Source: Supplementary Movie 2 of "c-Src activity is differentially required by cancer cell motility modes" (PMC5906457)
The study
The authors use A375 cells, a human melanoma line carrying BRAF V600E, and test a set of clinically used or trialled inhibitors of oncogenic signalling pathways, to learn which pathways influence how cancer cells attach, change shape and migrate.

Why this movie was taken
It belongs to the inhibitor screen and shows one of the drugs, the Src inhibitor Dasatinib (500 nM). A separate movie shows an untreated control. The cells sit on fibronectin-coated glass and express paxillin tagged with EGFP, a marker of focal adhesions (the sites where the cell is attached to the matrix); paxillin can also be diffuse in the cytoplasm. Single greyscale panel, widefield fluorescence, focused on the ventral (glass-facing) cell surface; brighter means more paxillin-EGFP. The clock at top left runs from 0 to 118 min over 60 frames, about 2 min apart. The label "Dasatinib" marks drug treatment; it is absent from the first frame and present in the last. No scale bar is visible in the first and last frames.

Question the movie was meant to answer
Does inhibiting Src with Dasatinib affect the focal adhesions, spread area and shape of an adherent cell, and if so, how and over what time?

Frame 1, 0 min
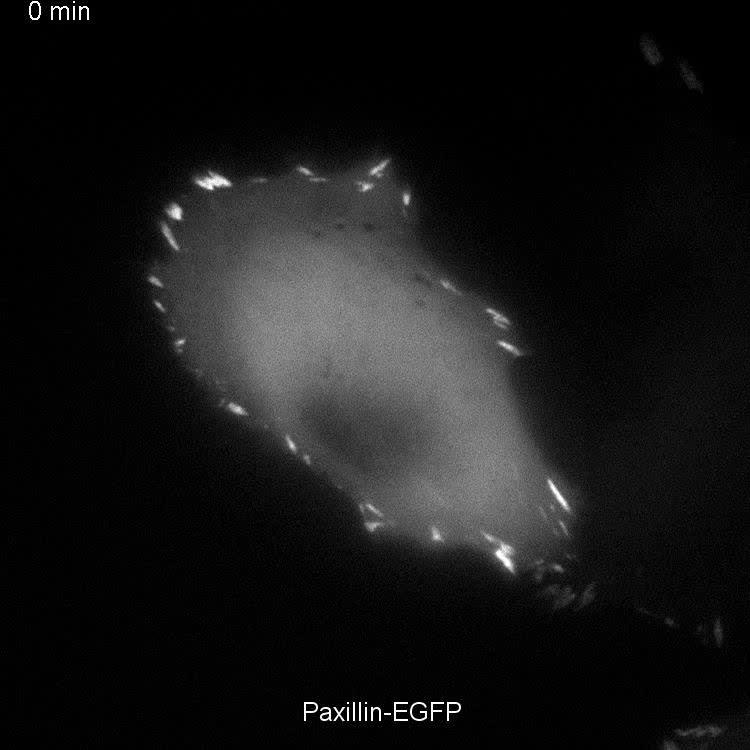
This A375 melanoma cell holds onto fibronectin through integrins, whose cytoplasmic tails recruit talin, vinculin and paxillin and connect to contractile actomyosin. In other adherent cells, Src acts with FAK at these sites, phosphorylating paxillin and p130Cas. That signalling promotes Rac-driven protrusion and adhesion turnover, and it can restrain RhoA, so the cell can keep gripping and letting go as it moves. Dasatinib will test how much this cell's attachment and shape depend on that activity, although the drug also inhibits Abl and other kinases.

Before treatment, the cell is well spread and elongated, with one broad end and one narrower end. Paxillin is concentrated in short, streak-like adhesions around almost the whole margin, and few are visible under the cell body. The edge curves slightly inward between some of them, so the cell is probably under contractile tension and pulling on these anchors. A large paxillin pool remains diffuse in the cytoplasm, brightest where the cell is probably thickest, while the nucleus largely excludes it and appears as a dim oval toward the narrower end. Fainter adhesions beyond that end and farther away probably belong to neighbouring cells. The broad end may be the front, but one frame cannot show migration or adhesion turnover.

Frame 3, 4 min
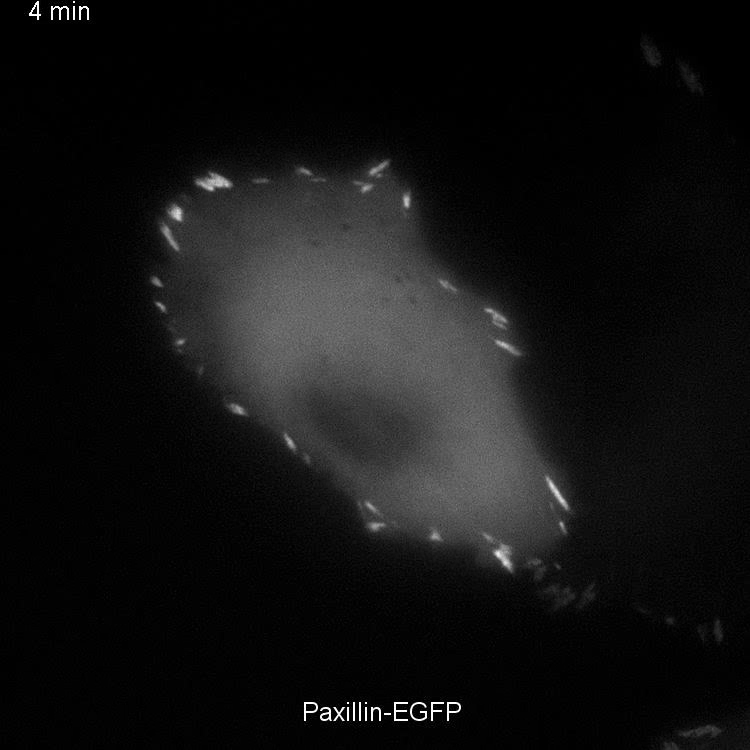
The cell holds its shape on a stable set of anchors while its smallest adhesions change, and the drug label is still absent, so this is untreated behaviour. Nearly all the large paxillin streaks keep their place and orientation around the margin, which suggests that their integrin links to fibronectin and actomyosin are holding under a steady load. Individual paxillin molecules may still exchange rapidly within these lasting structures, as they do in other cells.

The turnover that is visible is among the weakest contacts: several faint specks along the margin beside the nucleus and near the narrow end fade, probably young adhesions that disassembled instead of maturing. Neither end advances clearly, so the broad end is not yet shown to be a front. Small paxillin-excluding spots in the cytoplasm shift, probably vesicles being moved inside the cell. Cytoplasm and adhesions dim together, which fits photobleaching better than paxillin leaving the adhesions.

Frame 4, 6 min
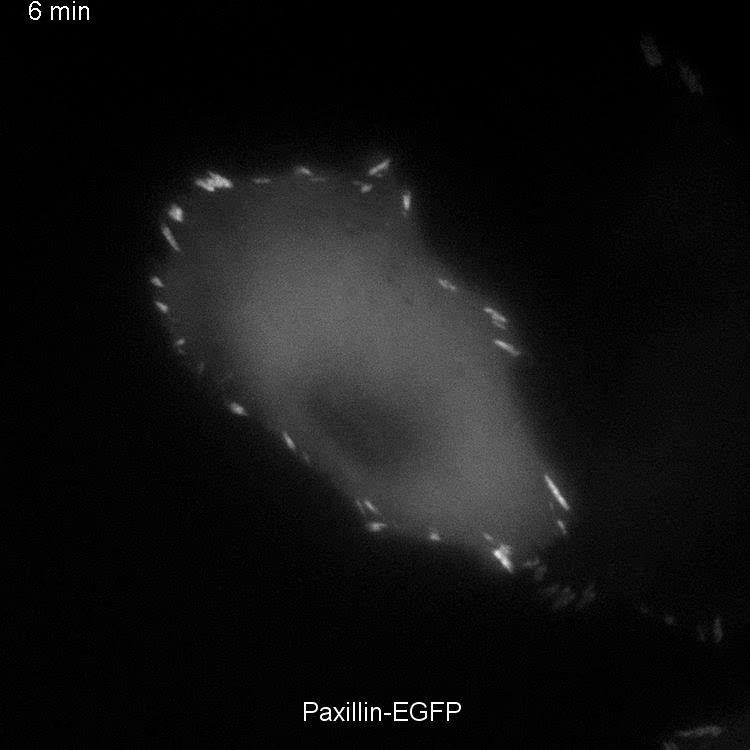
The cell is still holding its untreated steady state: no drug label has appeared, and the large paxillin adhesions keep their positions, lengths and orientations around both ends. The margin between them neither advances nor pulls in, so contractile pull and anchorage probably remain balanced. This gives a short baseline for judging Dasatinib, although six minutes is too brief to reveal slow migration or the lifetime of the larger adhesions.

Any remodelling is again confined to the weakest contacts. Very faint paxillin marks are now just discernible inside the edge of the side nearest the nucleus, between established adhesions; they could be nascent adhesions, but they are close to the noise and need to persist to count. The small paxillin-excluding spots toward the broad end are harder to make out, probably because those vesicles moved or left the focal plane. Slight further dimming of the cytoplasm still fits bleaching, with no sign of adhesion loss.

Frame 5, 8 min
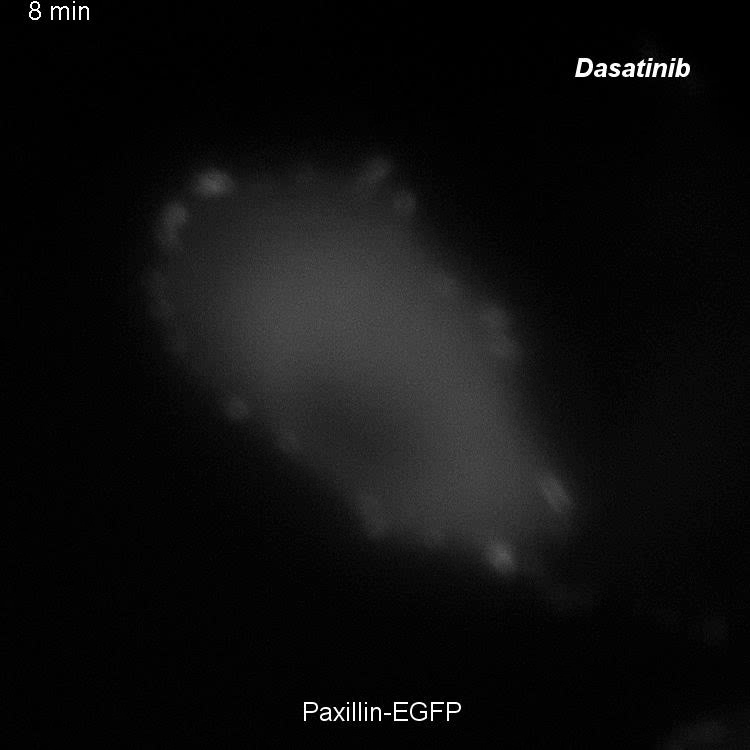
Dasatinib has now reached the cell, but its anchorage has not visibly changed yet. The paxillin streaks turn into dim, rounded smudges all at once, and so do the neighbouring cells' adhesions. The focus therefore probably slipped when the drug was added, so this is not evidence of adhesion disassembly. The larger smudges sit where the main adhesions were, and the cell keeps its elongated outline with no clear retraction at either end, so it is probably still held by the same anchors. The smallest contacts cannot be judged in this frame.

Underneath, the drug is probably crossing the membrane and occupying the ATP pocket of Src-family kinases. In other cells this lowers phosphorylation of paxillin and p130Cas within minutes, whereas adhesions and shape can take longer to follow. Loss of Src signalling could slow adhesion turnover and protrusion, or shift the balance toward contraction; sharper frames are needed to tell which.

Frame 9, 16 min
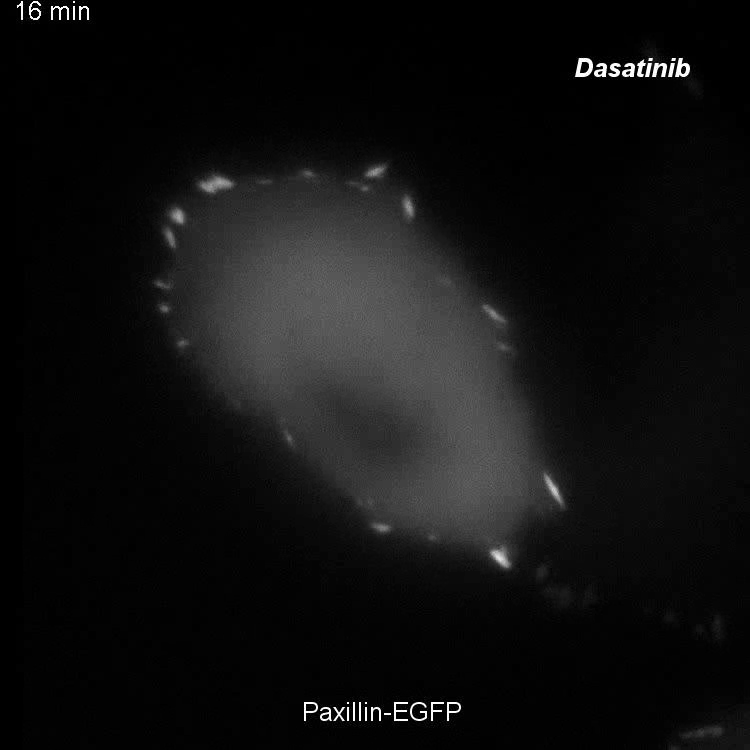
The cell keeps most of its anchors in the first minutes of Dasatinib, but is now losing a few of the weaker ones along its flanks. As focus recovers, paxillin streaks reappear at both ends in their earlier places and orientations, confirming that the blur at drug addition was not adhesion loss.

One contact on the nuclear side, still distinct at 12 min, fades by 14 and is almost gone by 16, while its neighbours sharpen, so this is probably real disassembly. A faint contact on the opposite flank also weakens. The margin now looks slightly drawn in beside the lost contact and between the two large adhesions at the narrow end, although sharper focus may exaggerate this.

Reduced Src–FAK signalling may be limiting new protrusion while actomyosin pull continues, leaving weak contacts unreplaced. However, small adhesions also turned over before treatment, so these losses cannot yet be assigned to the drug. The surviving adhesions show that rapid, wholesale detachment has not occurred.

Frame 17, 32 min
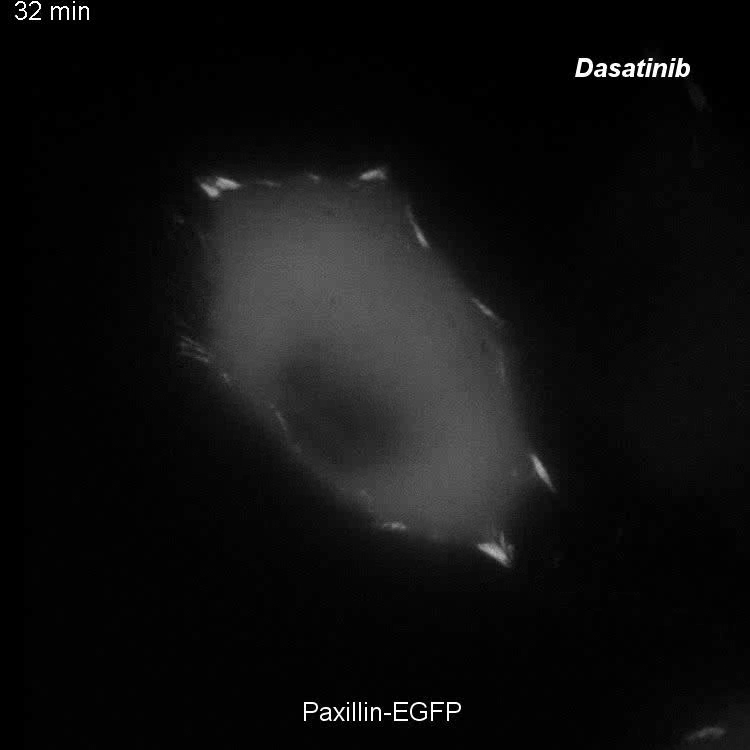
The cell is now contracting inward and losing its grip on one side of its broad end. The paxillin contacts there split into thinner streaks from about 24 min. By 32 min those nearest the corner have almost gone and the cell body has drawn back, most clearly after 30 min, leaving faint remnants outside it; those nearer the nucleus have become a fan of thin streaks pointing into the cell. Spread area, only about 2% below baseline at 22 min, is now about 12% below. This looks like actomyosin pulling adhesions apart or sliding them inward while little new protrusion replaces them.

Elsewhere, the surviving anchors probably take up more load. The contact at the opposite corner of the broad end lengthens and slides along the flank, and the one beside the nucleus is drawn into a thin line along the margin.

A dim neighbouring cell that reached the narrow end also lets go: its contacts vanish between 28 and 32 min and its body starts to withdraw. Loss of attachment is therefore not confined to one cell.

Low Src–FAK signalling could produce this by reducing Rac-driven protrusion and relieving restraint on RhoA; in endothelial cells Dasatinib activates RhoA and causes retraction from fibronectin (PMC5387130). The movie reports neither GTPase.

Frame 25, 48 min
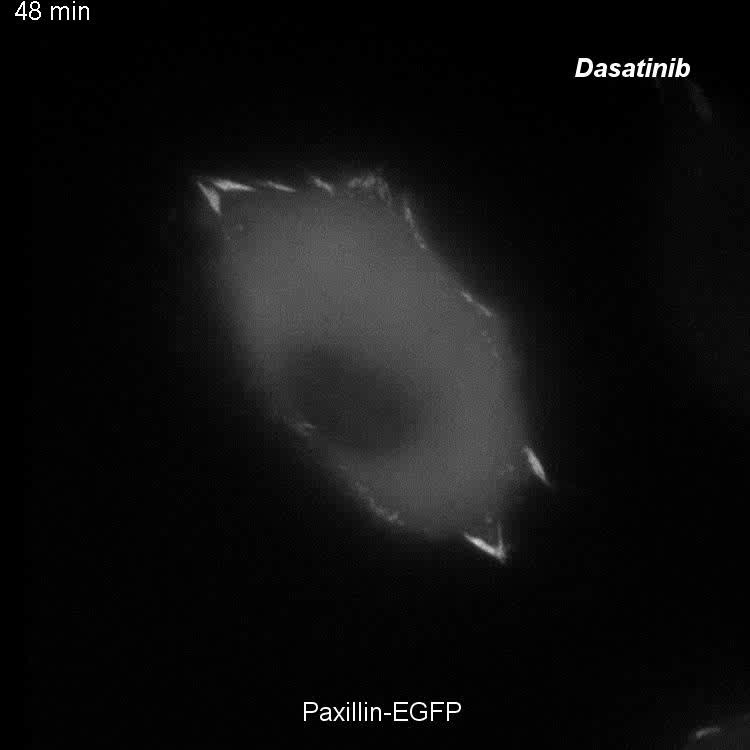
The cell finishes releasing one side of its broad end and then settles on fewer anchors. The fan of paxillin streaks there is almost gone by 34 min, and the body draws in over the same few minutes. Spread area falls to about 82% of baseline by 36–38 min and then holds to 48 min, so contraction is balanced again by the remaining adhesions rather than shrinking the cell continuously. The released flank runs as a soft-edged slope from the broad-end corner toward the nucleus, probably because the edge has lifted off the glass.

The adhesions at that corner and the narrow-end tip become V-shaped, each arm lying along an adjoining edge. Peripheral actin bundles probably pull the anchors along both margins. Both narrow-end anchors also slide slightly inward, so strong adhesions remain but slip.

Remodelling has not stopped. The opposite broad-end corner breaks into small paxillin clusters by 46–48 min. Beside the nucleus, the contact earlier stretched along the margin shortens and turns to point into the cell, and small contacts appear between it and the narrow end. Dasatinib is therefore not simply freezing adhesions here.

The neighbour that let go continues to draw away. Contraction without replacement protrusion would fit both cells, although other drug targets could contribute.

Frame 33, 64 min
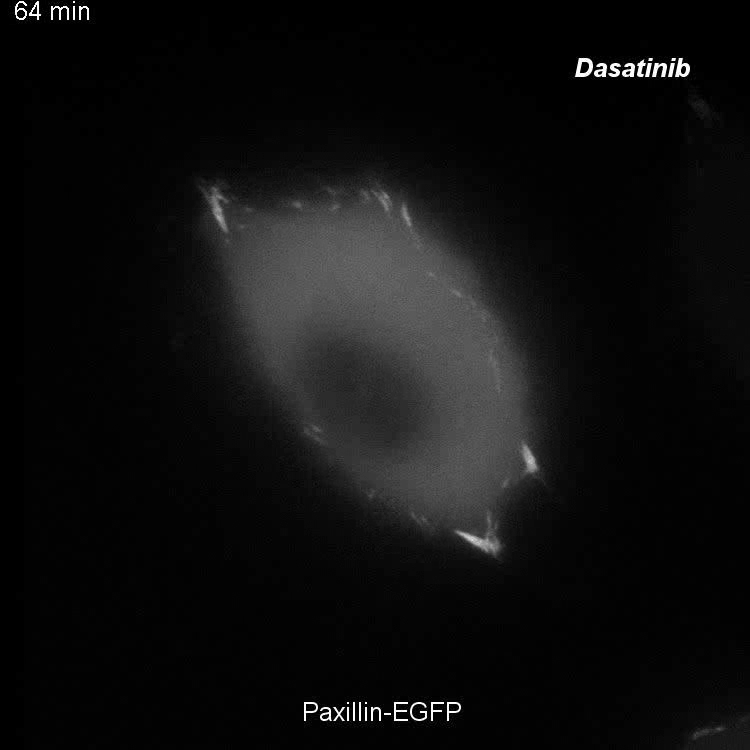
The cell holds its reduced spread area until about 62 min, but its anchorage across the broad end is being lost underneath, and the edge there now begins to release. The arm of the V-shaped adhesion along that edge thins and breaks up from about 54–58 min. By 64 min mostly small paxillin specks remain along the edge, lying at or outside the withdrawing cytoplasm. The other arm persists and reaches farther down the flank, so the corner probably now carries its load mainly along that side.

On the flank opposite the nucleus, a short contact gives way to a chain of tiny adhesions curving toward the narrow end, with hazy cytoplasm bulging beyond it. The cell body probably overhangs its attached footprint there as it thickens, rather than spreading a new protrusion. The narrow-end anchors hold while the margin between them bows inward, consistent with sustained tension.

Adhesions can therefore be dismantled for several minutes before the edge moves, which suggests that the remaining contacts share the load until too few are left. Small contacts still form under Dasatinib, but these stay small and spreading does not recover. Weakened Src–FAK–Rac signalling could explain this, although the movie reports none of these activities.

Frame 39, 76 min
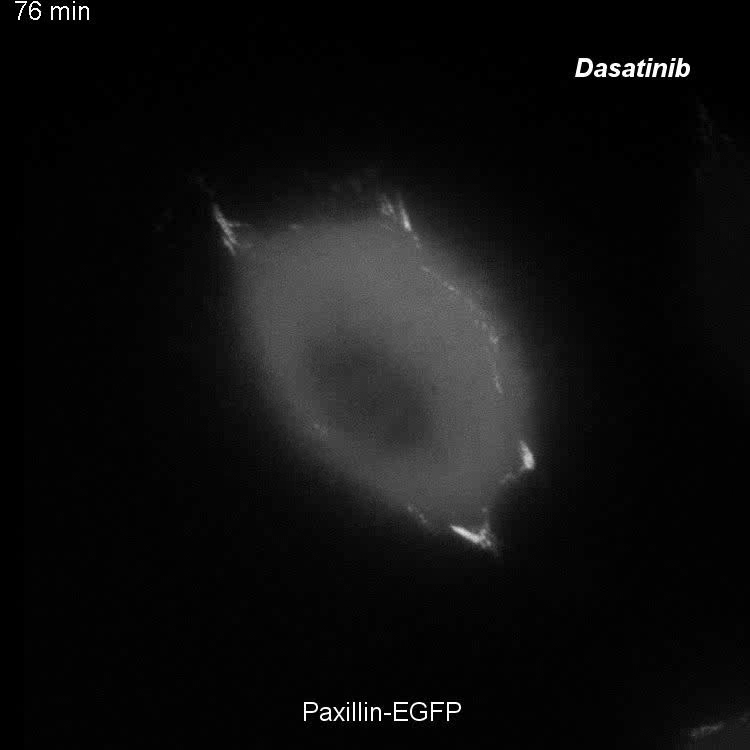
The cell keeps contracting toward its centre, now by dragging its broad-end anchors inward rather than letting go of them all at once. The corner adhesion on the nuclear side loses paxillin from its outer tip while its inner end persists and shifts toward the body, gaining a short branch along the broad-end edge from about 68–70 min. It is probably sliding under actomyosin pull, disassembling at its outer end while paxillin is retained or added at the inner end. The specks across that edge fade as the cytoplasm draws back, leaving faint traces outside, perhaps retraction fibres.

The small cluster beside the nucleus shrinks by about 68 min to a short contact, dimmer at 76 but still in place, so a remodelled contact can last for many minutes under Dasatinib. On the opposite flank, the chain of tiny adhesions holds its place, and its middle becomes clearer without maturing into large streaks. Adhesion disassembly thus continues under the drug, while lasting protrusion is absent. The narrow-end anchors hold with only slight inward slippage, keeping the compacting cell attached.

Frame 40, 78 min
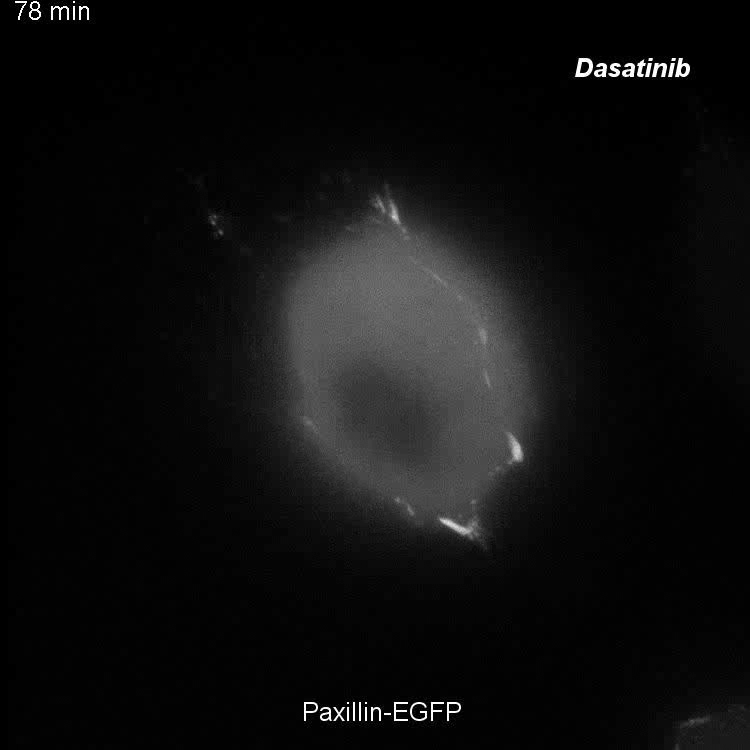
The cell abruptly loses its nuclear-side broad-end anchor, and the body recoils toward the contacts that still hold, losing about 12% of its spread area in two minutes. The corner adhesion, which had been sliding inward, is reduced to a few paxillin specks. These lie near its former inner end, well outside the withdrawn cytoplasm, so part of the plaque was probably left on the fibronectin. The break could lie at the integrin-actin linkage or in the membrane tether behind it.

Recoil this fast fits stored actomyosin tension more than gradual disassembly. The flank becomes rounded, and the nucleus shifts toward the narrow end relative to the remaining adhesions.

Those adhesions all move together by the same small amount as a neighbouring cell's, which is field drift; they keep their grip. The flank chain now contains a few short, clearer streaks, perhaps from added load, and the contact beside the nucleus is sharper and sits at the retracted margin. Contraction has apparently exceeded anchorage here, after about 70 minutes in Dasatinib.

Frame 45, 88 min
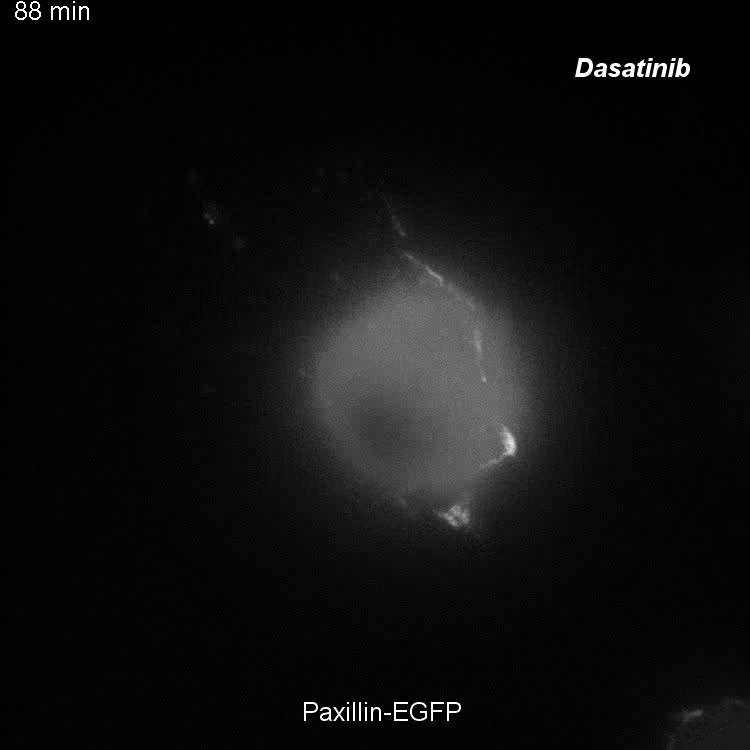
The cell is rounding up, its contraction now stripping contacts from both ends. The last large broad-end adhesion thins to a single streak by 84-86 min and is a faint trace outside the cytoplasm by 88. The body withdraws steadily past it, unlike the abrupt recoil at 78. Contacts beside the nucleus also fade, mostly by 86-88 min, while the narrow-end tip's solid streak breaks into small paxillin clumps from about 84, although sharp structures persist nearby. That anchor is probably failing piecemeal under load.

The flank chain holds its place and forms more continuous streaks toward the broad end, while the other narrow-end anchor gains a clear paxillin line along the inward-curved edge between the two anchors. Adhesions are therefore still being reinforced where the cell stays attached, perhaps by redistributed tension.

The nuclear shadow shrinks and blurs by 86-88, probably because the thickening body lifts the nucleus from the focal plane. Mitotic rounding is a less likely alternative, since some paxillin exclusion remains.

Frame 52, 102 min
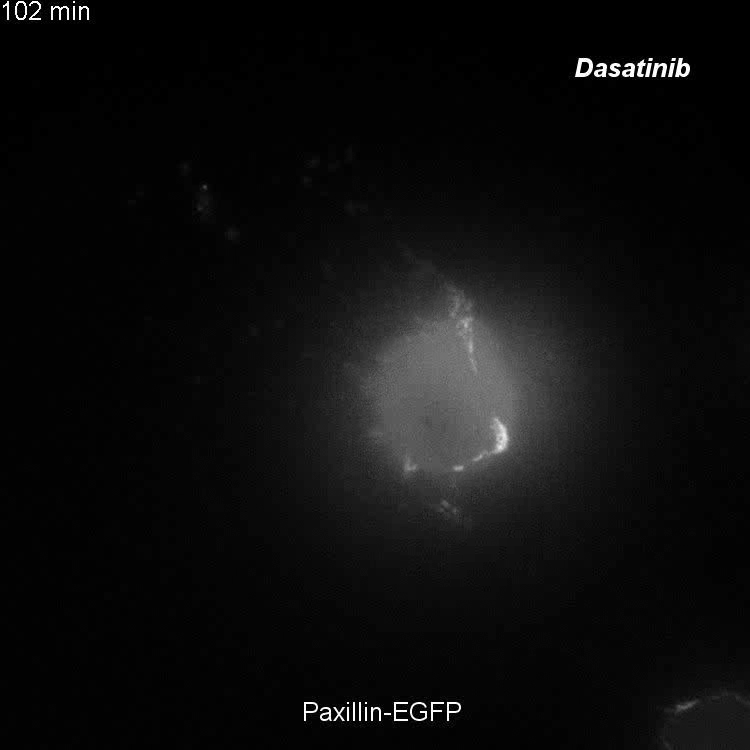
The cell keeps rounding up and is now held mainly by two surviving anchor groups on the flank opposite the nucleus. Its body draws toward them from the nuclear side, and most of the shrinkage is over by about 96 min, when the visible area reaches about 40% of its starting value. The widening haze probably comes from a taller body overhanging the glass, so the attached footprint may be smaller still. The nuclear shadow fades to a faint smudge, consistent with the nucleus being lifted, though this alone cannot rule out mitotic rounding.

The narrow-end tip clumps persist to about 98 min, then fade to remnants outside the withdrawn cytoplasm, supporting piecemeal failure. The flank chain disassembles at its broad-end side and condenses into short streaks where it used to bend, while its inner end stays put. The other narrow-end anchor holds, and paxillin extends from it along the retracting edge.

A small contact also appears near the nucleus from about 94 min and brightens by 102. Dasatinib therefore still permits adhesion assembly, probably along edges under tension, but these contacts do not restore spreading. Paxillin specks remain on the abandoned ground, probably torn-off membrane or retraction-fibre remnants.

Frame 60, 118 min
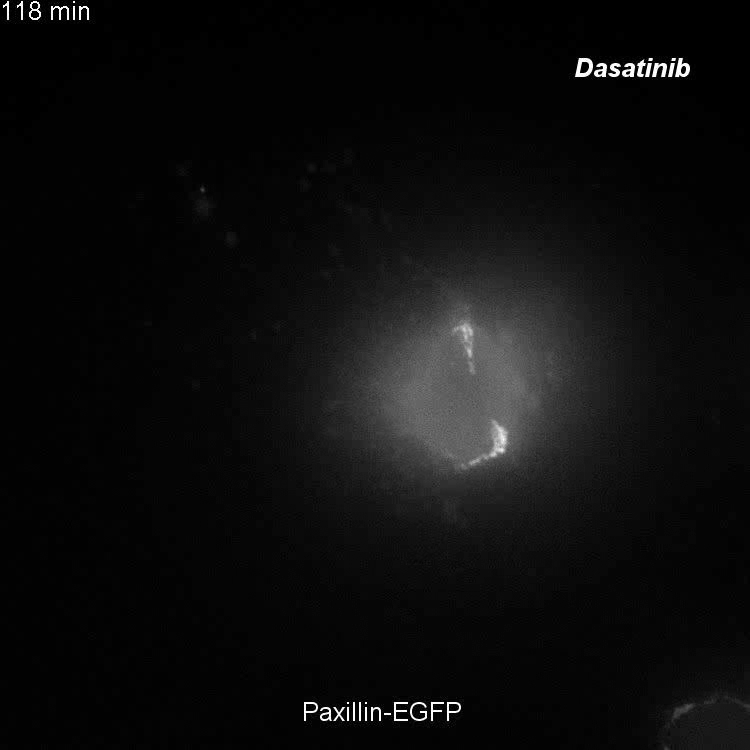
The cell has rounded up and now hangs on two anchor groups, having lost its last contact on the nuclear side. That small contact, assembled under Dasatinib, is still bright at 104 min, fades sharply by 106 and is gone by 110, so it was short-lived. The body edge there then becomes hazy and irregular, bulging around 112 min and evening out by 118. An overhanging, perhaps blebbing, cortex fits better than a spreading protrusion, since no new lasting adhesions form beneath it.

The flank group loses its outer clumps and becomes a compact wedge. The narrow-end anchor and its paxillin line hold their positions, with cytoplasm overhanging beyond both. The visible area no longer shrinks, so tension is probably balanced between the two groups.

About 110 minutes in Dasatinib thus ends with few but bright adhesions and a small, rounded footprint, reached through stepwise anchor loss. This fits contraction continuing without lasting protrusion. A separate untreated cell kept its spread area within a few percent for the same two hours, so such rounding is not simply what these cells do under imaging. A neighbour at the field edge still shows marginal paxillin, so the extent of the response may vary, and one treated cell cannot separate Src from Dasatinib's other targets.

